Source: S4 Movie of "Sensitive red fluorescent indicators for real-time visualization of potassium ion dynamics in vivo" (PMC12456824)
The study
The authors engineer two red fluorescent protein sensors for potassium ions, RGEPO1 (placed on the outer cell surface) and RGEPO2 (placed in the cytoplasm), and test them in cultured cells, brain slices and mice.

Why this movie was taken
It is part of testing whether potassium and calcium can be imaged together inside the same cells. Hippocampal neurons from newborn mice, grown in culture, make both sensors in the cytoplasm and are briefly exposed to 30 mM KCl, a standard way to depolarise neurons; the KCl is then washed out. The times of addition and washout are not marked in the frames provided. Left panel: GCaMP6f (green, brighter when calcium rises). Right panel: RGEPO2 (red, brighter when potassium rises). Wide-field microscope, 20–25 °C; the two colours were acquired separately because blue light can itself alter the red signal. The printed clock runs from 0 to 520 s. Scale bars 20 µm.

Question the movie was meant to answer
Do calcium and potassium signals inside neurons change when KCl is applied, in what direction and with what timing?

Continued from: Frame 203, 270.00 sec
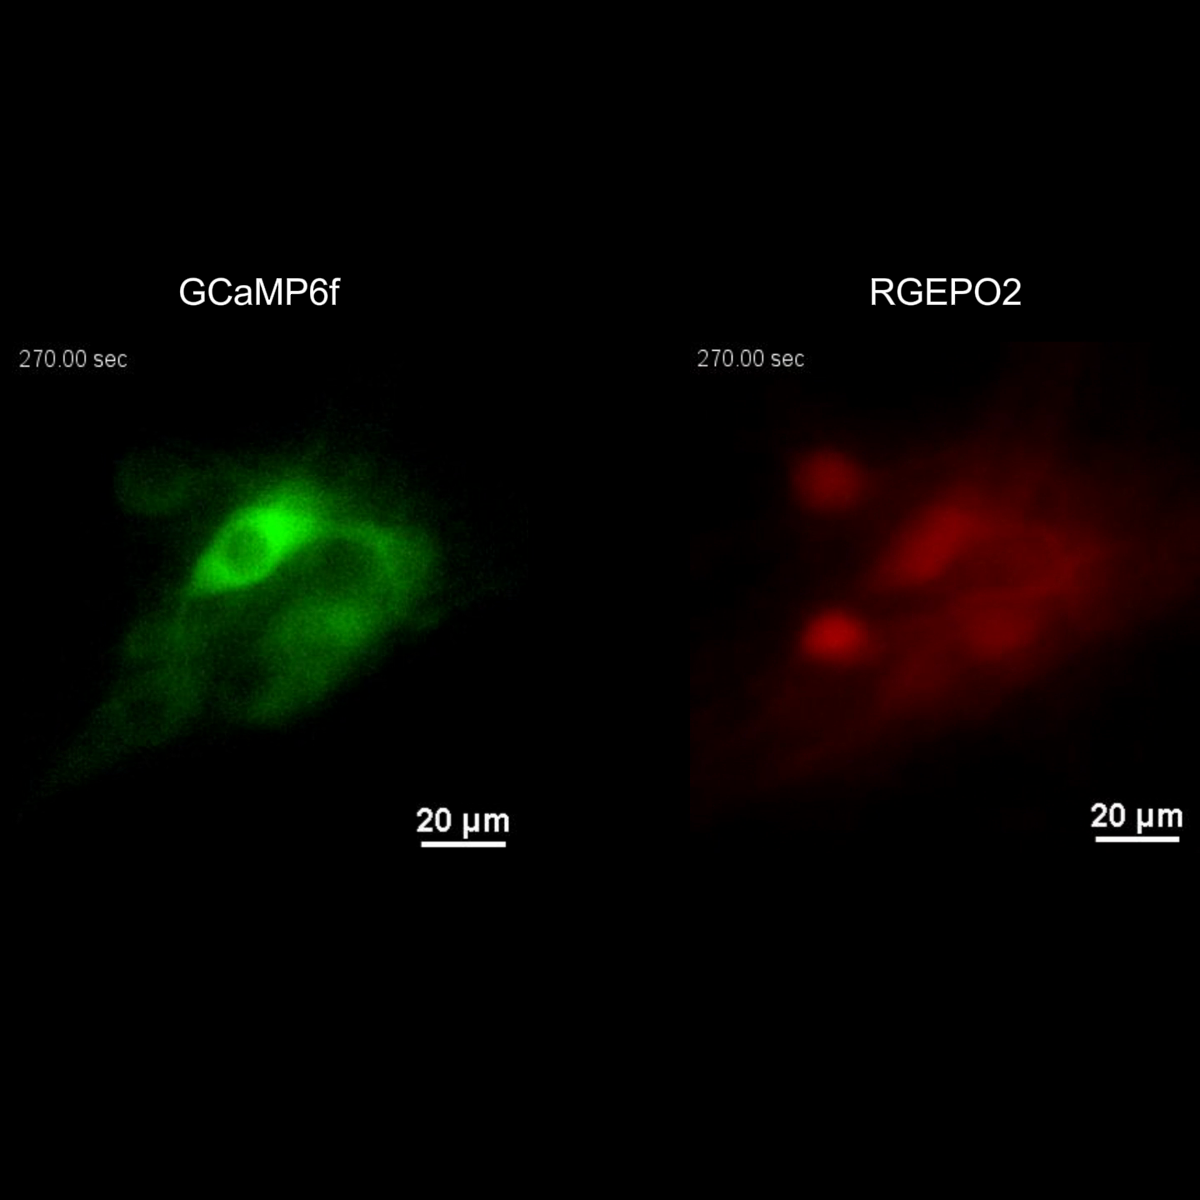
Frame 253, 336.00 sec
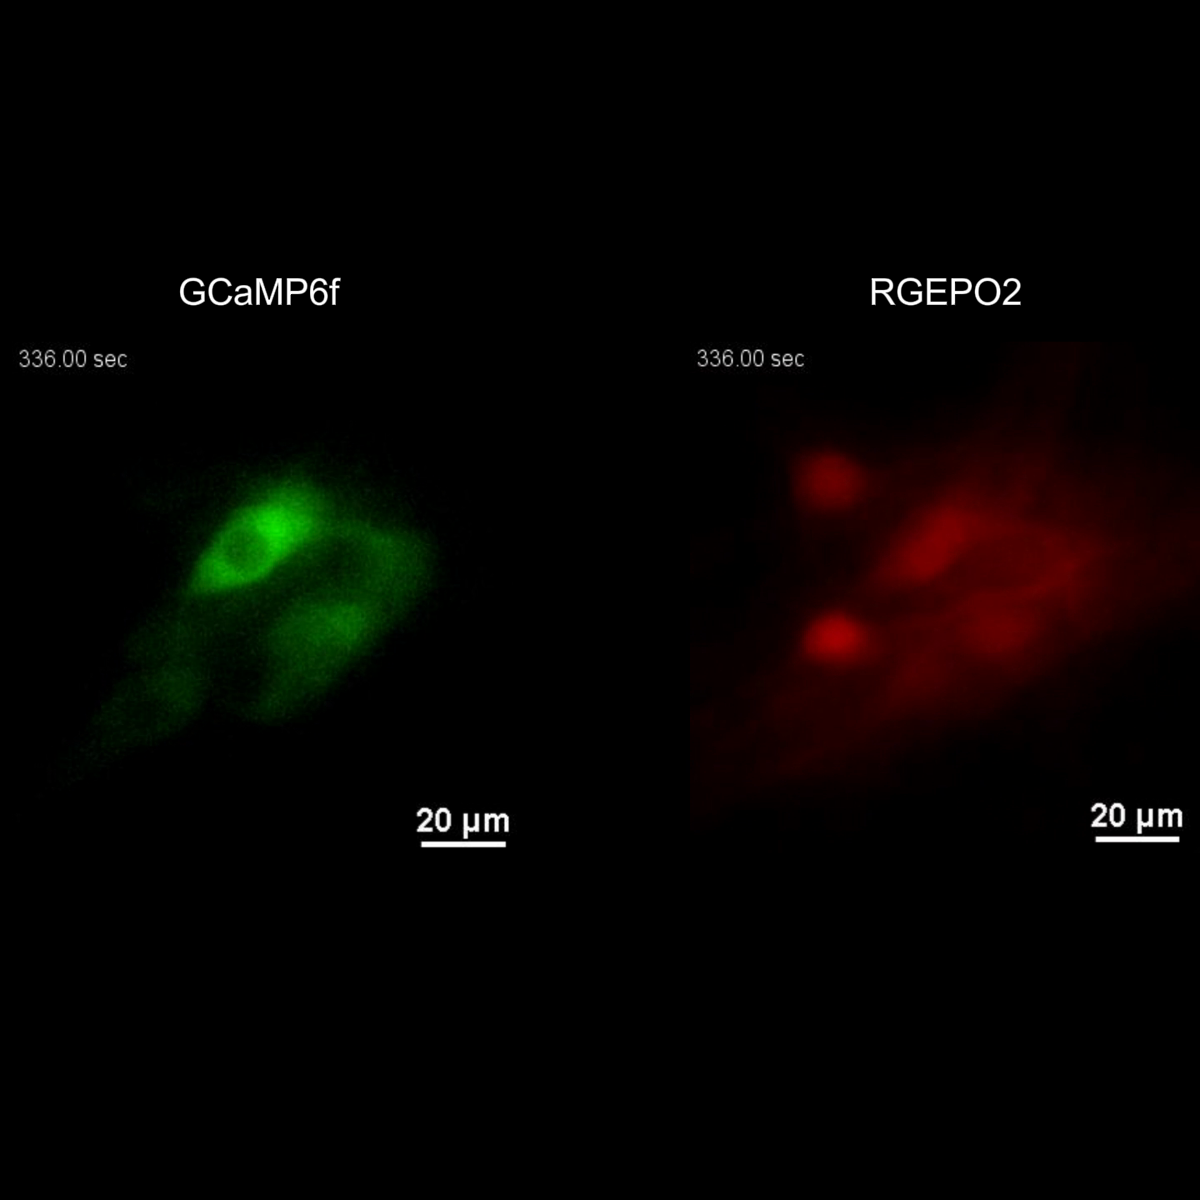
The larger neurons hold most of the reloaded calcium for about a minute, with only a small net loss. GCaMP6f is highest from about 270 to 290 s, falls some 8% by 300 s in the elongated soma, its large neighbour and the lower somata, and then stays level to 326 s. The upper compact cell loses its faint reload over the same time and sinks towards background. Entry and release therefore roughly match removal in the larger cells, while the smaller one clears, as it did after washout.

The image at 336 s is about 15% dimmer in every cell. That is no larger than the shared swings between images that began at 236 s, so it does not show that removal has suddenly gained. The swings could be synchronous firing or illumination, which this movie cannot separate.

RGEPO2 drifts slightly lower in the larger somata and processes but not in the compact cells. Potassium refilling is therefore still not evident over three minutes after the washout label, and lasting loss cannot be separated from bleaching.

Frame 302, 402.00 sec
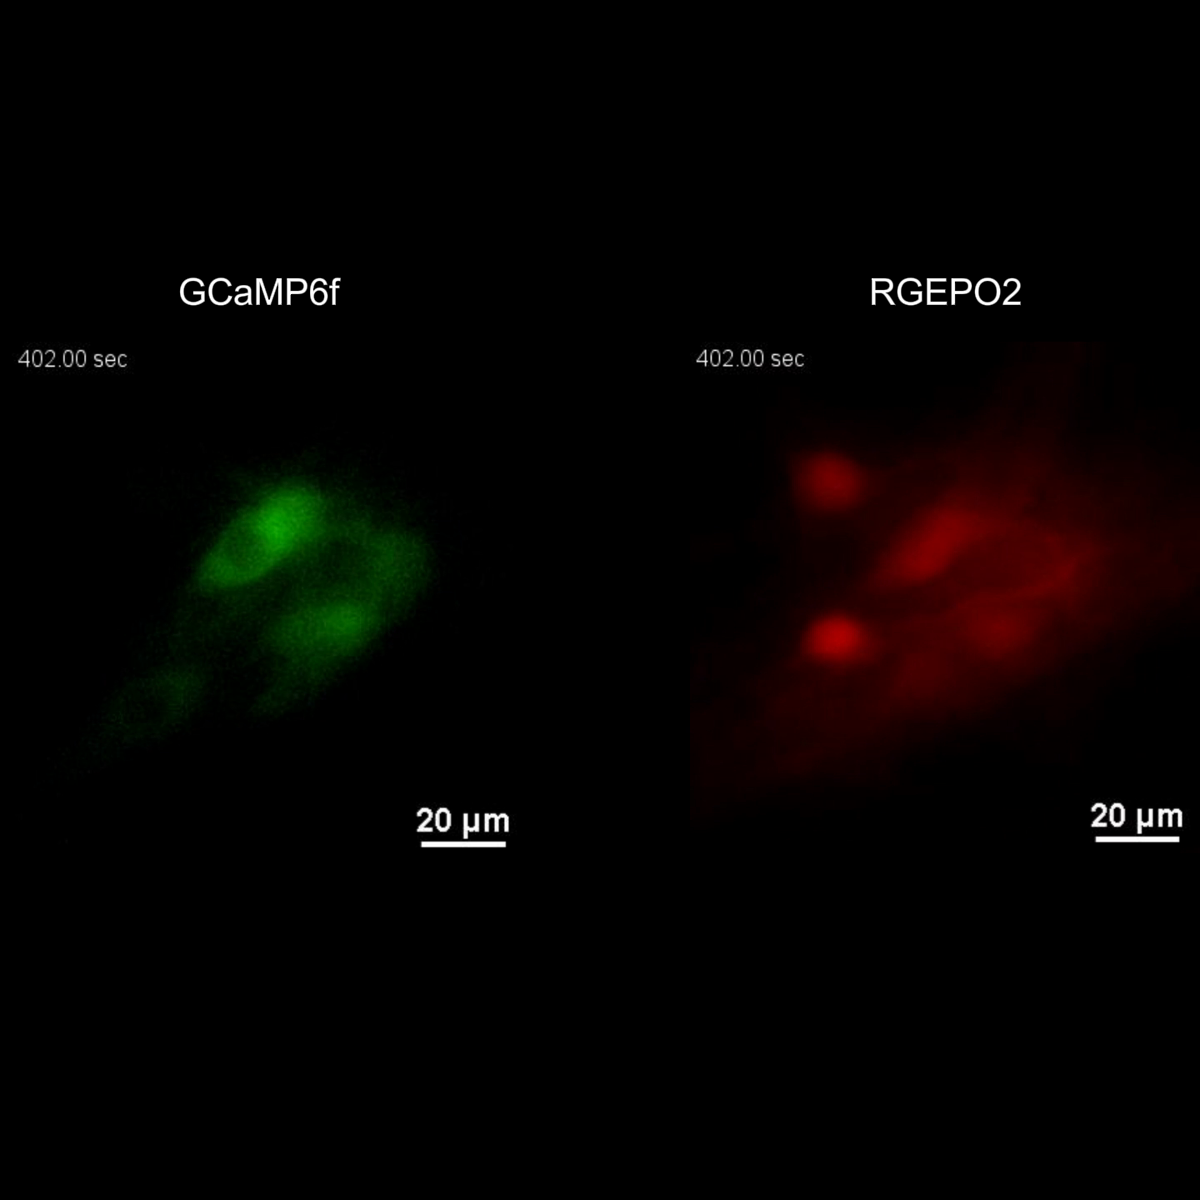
The larger neurons now clear calcium in a more sustained way, and potassium may be starting to recover in the compact cells. GCaMP6f swings back up by 338 s, then falls gradually from about 356 s in the elongated soma, its large neighbour and the lower somata. By 402 s these have lost about a quarter to over 40%, though all stay above rest. The compact round cells are near background.

RGEPO2 brightens from about 356 to 370 s in the two compact cells, by some 6% at 402 s, while the elongated soma and the other large somata stay flat and the processes still fade. Bleaching cannot cause a gain, and one limited to particular cells is not a shared brightness change. The cells that cleared their calcium first are thus the first to regain potassium signal, as expected if the Na⁺/K⁺-ATPase refills small cells sooner. The same pump would lower sodium and strengthen calcium export through Na⁺/Ca²⁺ exchange, though the large somata clear calcium here before any RGEPO2 gain. Recovery from acidification could also brighten the sensor, so refilling remains tentative.

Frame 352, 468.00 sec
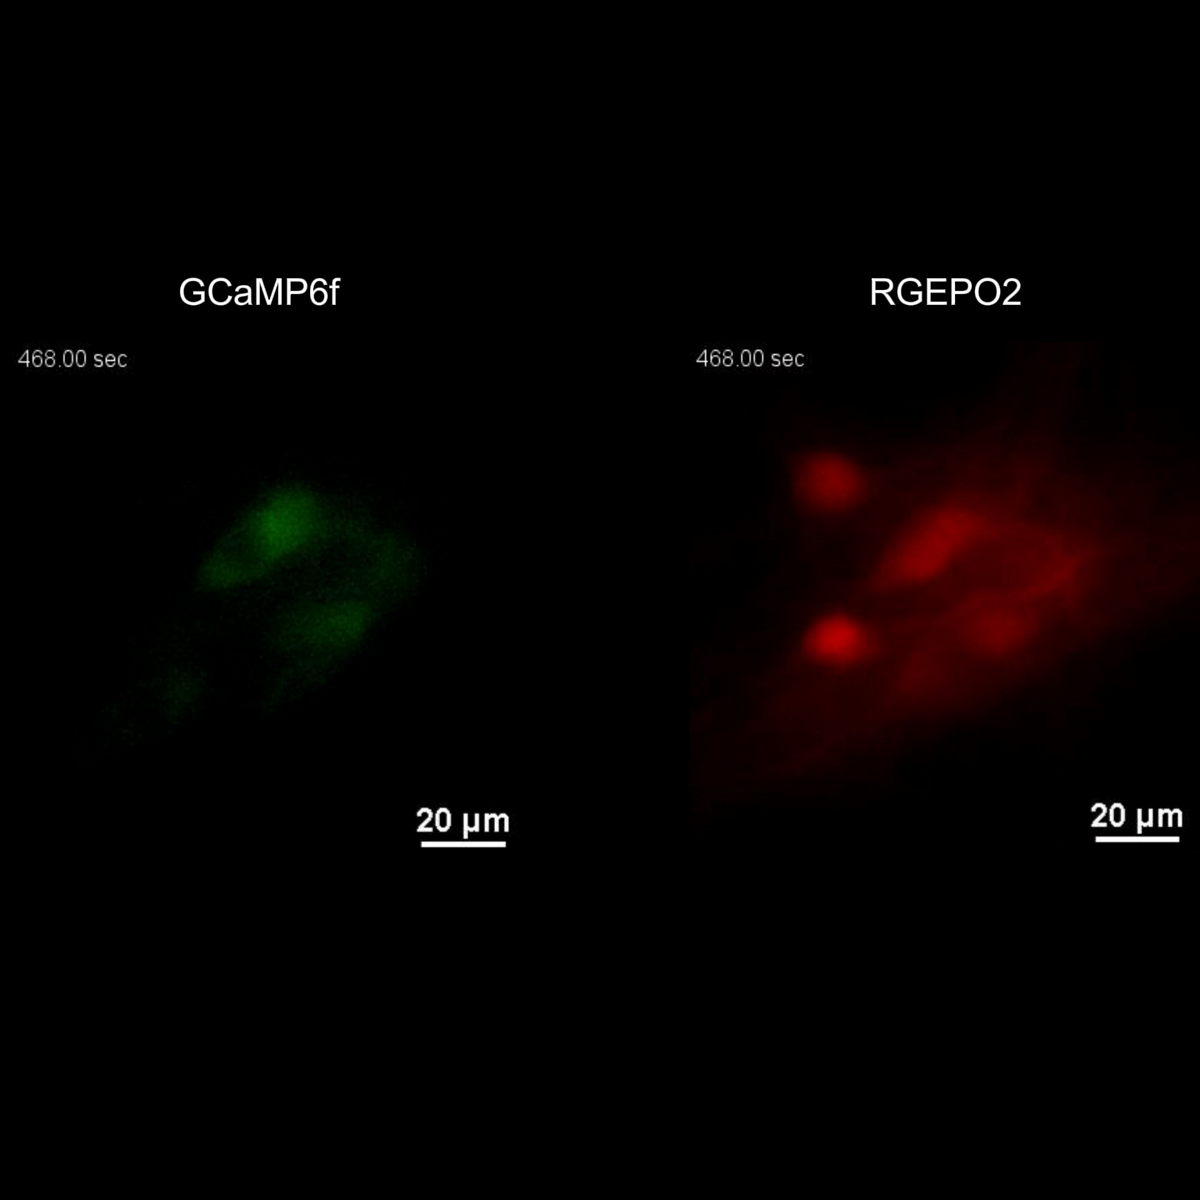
The larger neurons keep clearing calcium towards rest, and the potassium signal now begins to rise in them too. GCaMP6f falls by about half in the elongated soma, its large neighbour and the lower somata, apart from shared swings between images. The outermost lower soma nears background, but the elongated soma remains above rest. Sustained removal over about a minute fits restored extrusion and emptying mitochondria better than a sudden channel closure.

RGEPO2 keeps rising in the compact cells and, from about 430 s, gains a few per cent in the elongated soma and other large somata. Processes and haze do not gain. Cell edges are no sharper than before, so refocusing is an unlikely cause. In the compact cells, calcium had fallen long before, so their gain is unlikely to be a direct effect of falling calcium on the sensor. Na⁺/K⁺-ATPase uptake is the likely route, and it needs some external potassium, suggesting that "0 mM" means no added KCl. Recovery from acidification could also brighten RGEPO2, but would tend to raise GCaMP6f, so calcium must still be falling.

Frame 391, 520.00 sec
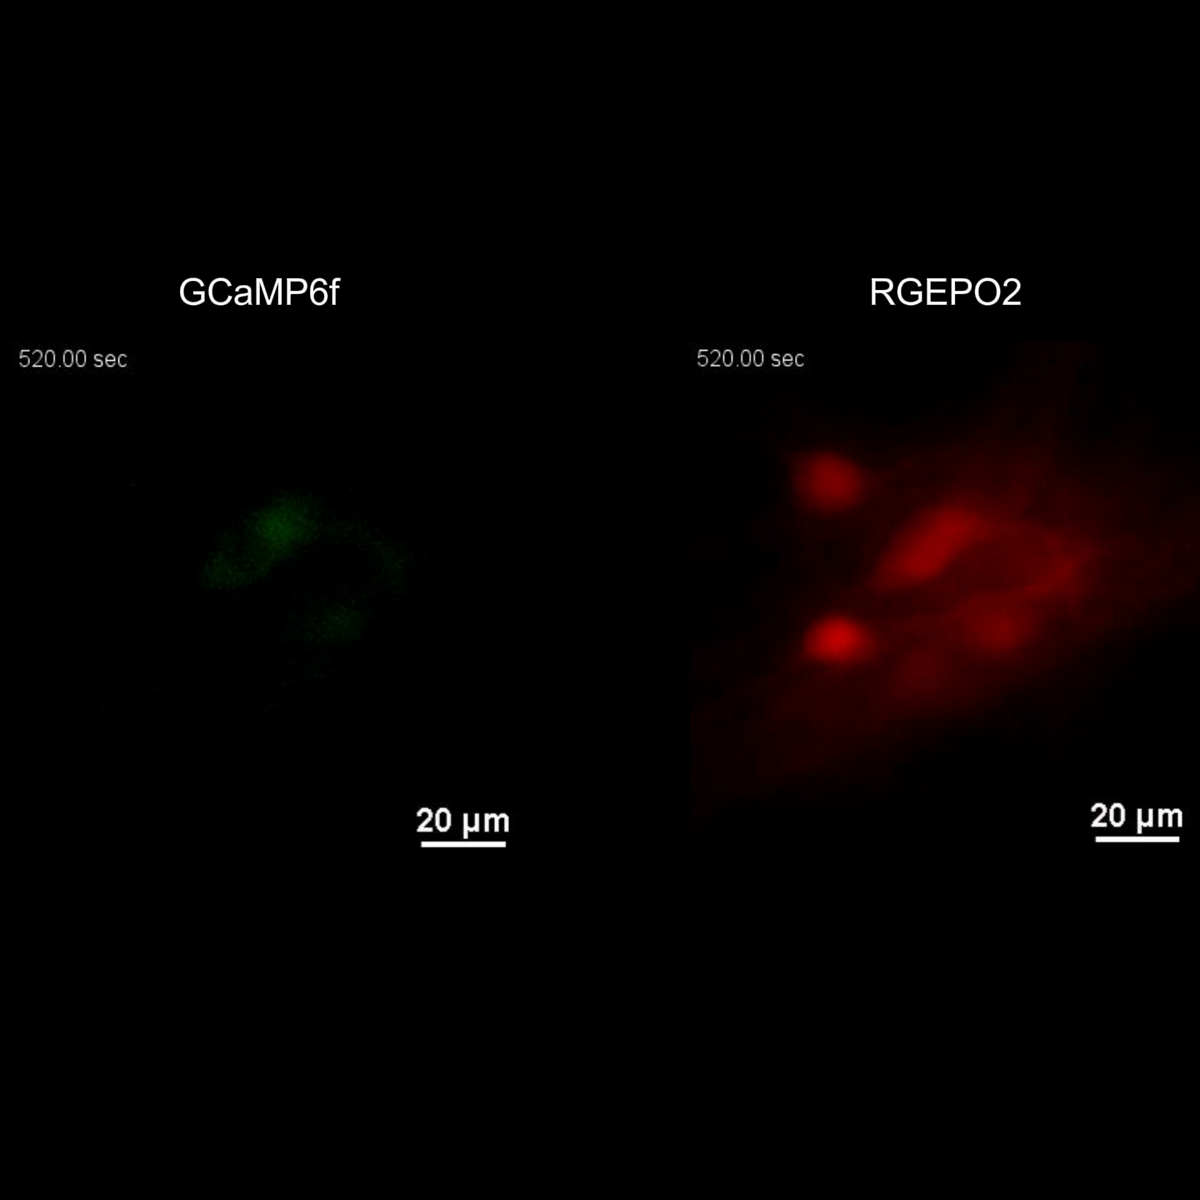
The neurons have brought calcium back to about its starting level, while their somata keep slowly regaining potassium signal. GCaMP6f falls gradually, and by 520 s it is at or slightly below its first brightness in the elongated soma and the lower soma. The outermost lower soma fades into background first, and the large neighbour thins to a faint arc. Emptied mitochondrial stores and restored extrusion probably explain this slow finish.

RGEPO2 dips across the field for a moment near 494 s, then reaches about 5% above its 468 s level in the elongated soma and the compact cells, with no gain in haze or processes. All somata still sit at only about half their level before KCl. Refilling by the Na⁺/K⁺-ATPase fits, with recovery from acidification still possible.

Overall, KCl raised calcium within 2 s, whereas the potassium signal did not drop at that step. It declined steadily from about 86 s, mostly after the washout label, and recovered only slightly. A slow fall is compatible with efflux from whole somata, but its similar size in all cells leaves acidification, bleaching or field-wide dimming open.

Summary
Resting neurons keep calcium low and potassium high inside. Raising external KCl depolarises them and normally opens voltage-gated calcium channels. GCaMP6f stayed low until the KCl label appeared at 50 s, then surged in all the visible cells by 52 s. RGEPO2 did not change at that step. Calcium declined until about 76–84 s while KCl was probably still present, plausibly through channel inactivation and removal, then slowly rose again to a second peak at about 146–152 s.

RGEPO2 rose slightly at 54–60 s, dipped a little in the somata by 62 s, and began a steady fall only from about 86 s. It was still about 80 to 85% of its starting level when washout was labelled at 118 s, and reached about half by 186 s in every soma. The two compact cells cleared most calcium by 204 s. The larger neurons dipped at about 230 s, brightened again to about 270 s, and cleared calcium steadily only from about 356 s, reaching their starting level by 520 s. RGEPO2 recovered slightly, first in the compact cells from about 356–370 s and in the larger somata from about 430 s. Restored Na⁺/K⁺-ATPase uptake is a likely but untested explanation.

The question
Partly. The calcium answer is clear: GCaMP6f rises within one 2 s interval (50 to 52 s) and returns to its starting level by 520 s. RGEPO2 changes in the opposite direction but much later, falling to about half between roughly 86 and 186 s, with about two thirds of the fall after the washout label, and recovering only by a few per cent of its starting level. Calcium therefore leads the clear potassium signal by over 30 s. This slow fall supports potassium loss, and the late somatic gain cannot come from bleaching. However, somata of different size, processes and haze fall by similar fractions, so acidification, bleaching or field-wide dimming could contribute. In cultured cortical neurons given 30 mM potassium, other sensors showed no fall, or a rise of about 9% (PMC6331434), so efflux is not a given. Saturation hides the calcium peak, and brightness alone gives no concentrations.

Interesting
1. The compact cells clear most of their calcium by 204 s, while the larger neurons remain loaded, and they are also the first to regain RGEPO2. They could have more membrane per volume, smaller mitochondrial loads or a different cell identity. The order is fairly certain, although unequal GCaMP6f levels may exaggerate it. Test with cell-type markers, ratiometric calcium imaging and mitochondrial uptake blockers.

2. The larger neurons brighten in GCaMP6f again between 230 and 270 s, starting with a sudden step in all cells at 236 s, after which all cells fluctuate together. Restarted synchronous firing, mitochondrial release, or sodium-weakened Na⁺/Ca²⁺ exchange could contribute, but so could unstable illumination. I am moderately sure that some reload is real, but not of its cause. Test with voltage recording, tetrodotoxin, and a calcium-insensitive reference dye.

3. RGEPO2 keeps falling for about a minute after washout and by the same fraction in all cells. Continued efflux, a starved pump if external potassium is near zero, or slow acidification could explain this. Confidence in the fall is high, but in its cause low. In the same study's glutamate movie, RGEPO2 falls within seconds of the calcium rise and the background hardly changes, so the sensor is not simply slow. Test with pH imaging, ouabain, and a potassium-insensitive control sensor.

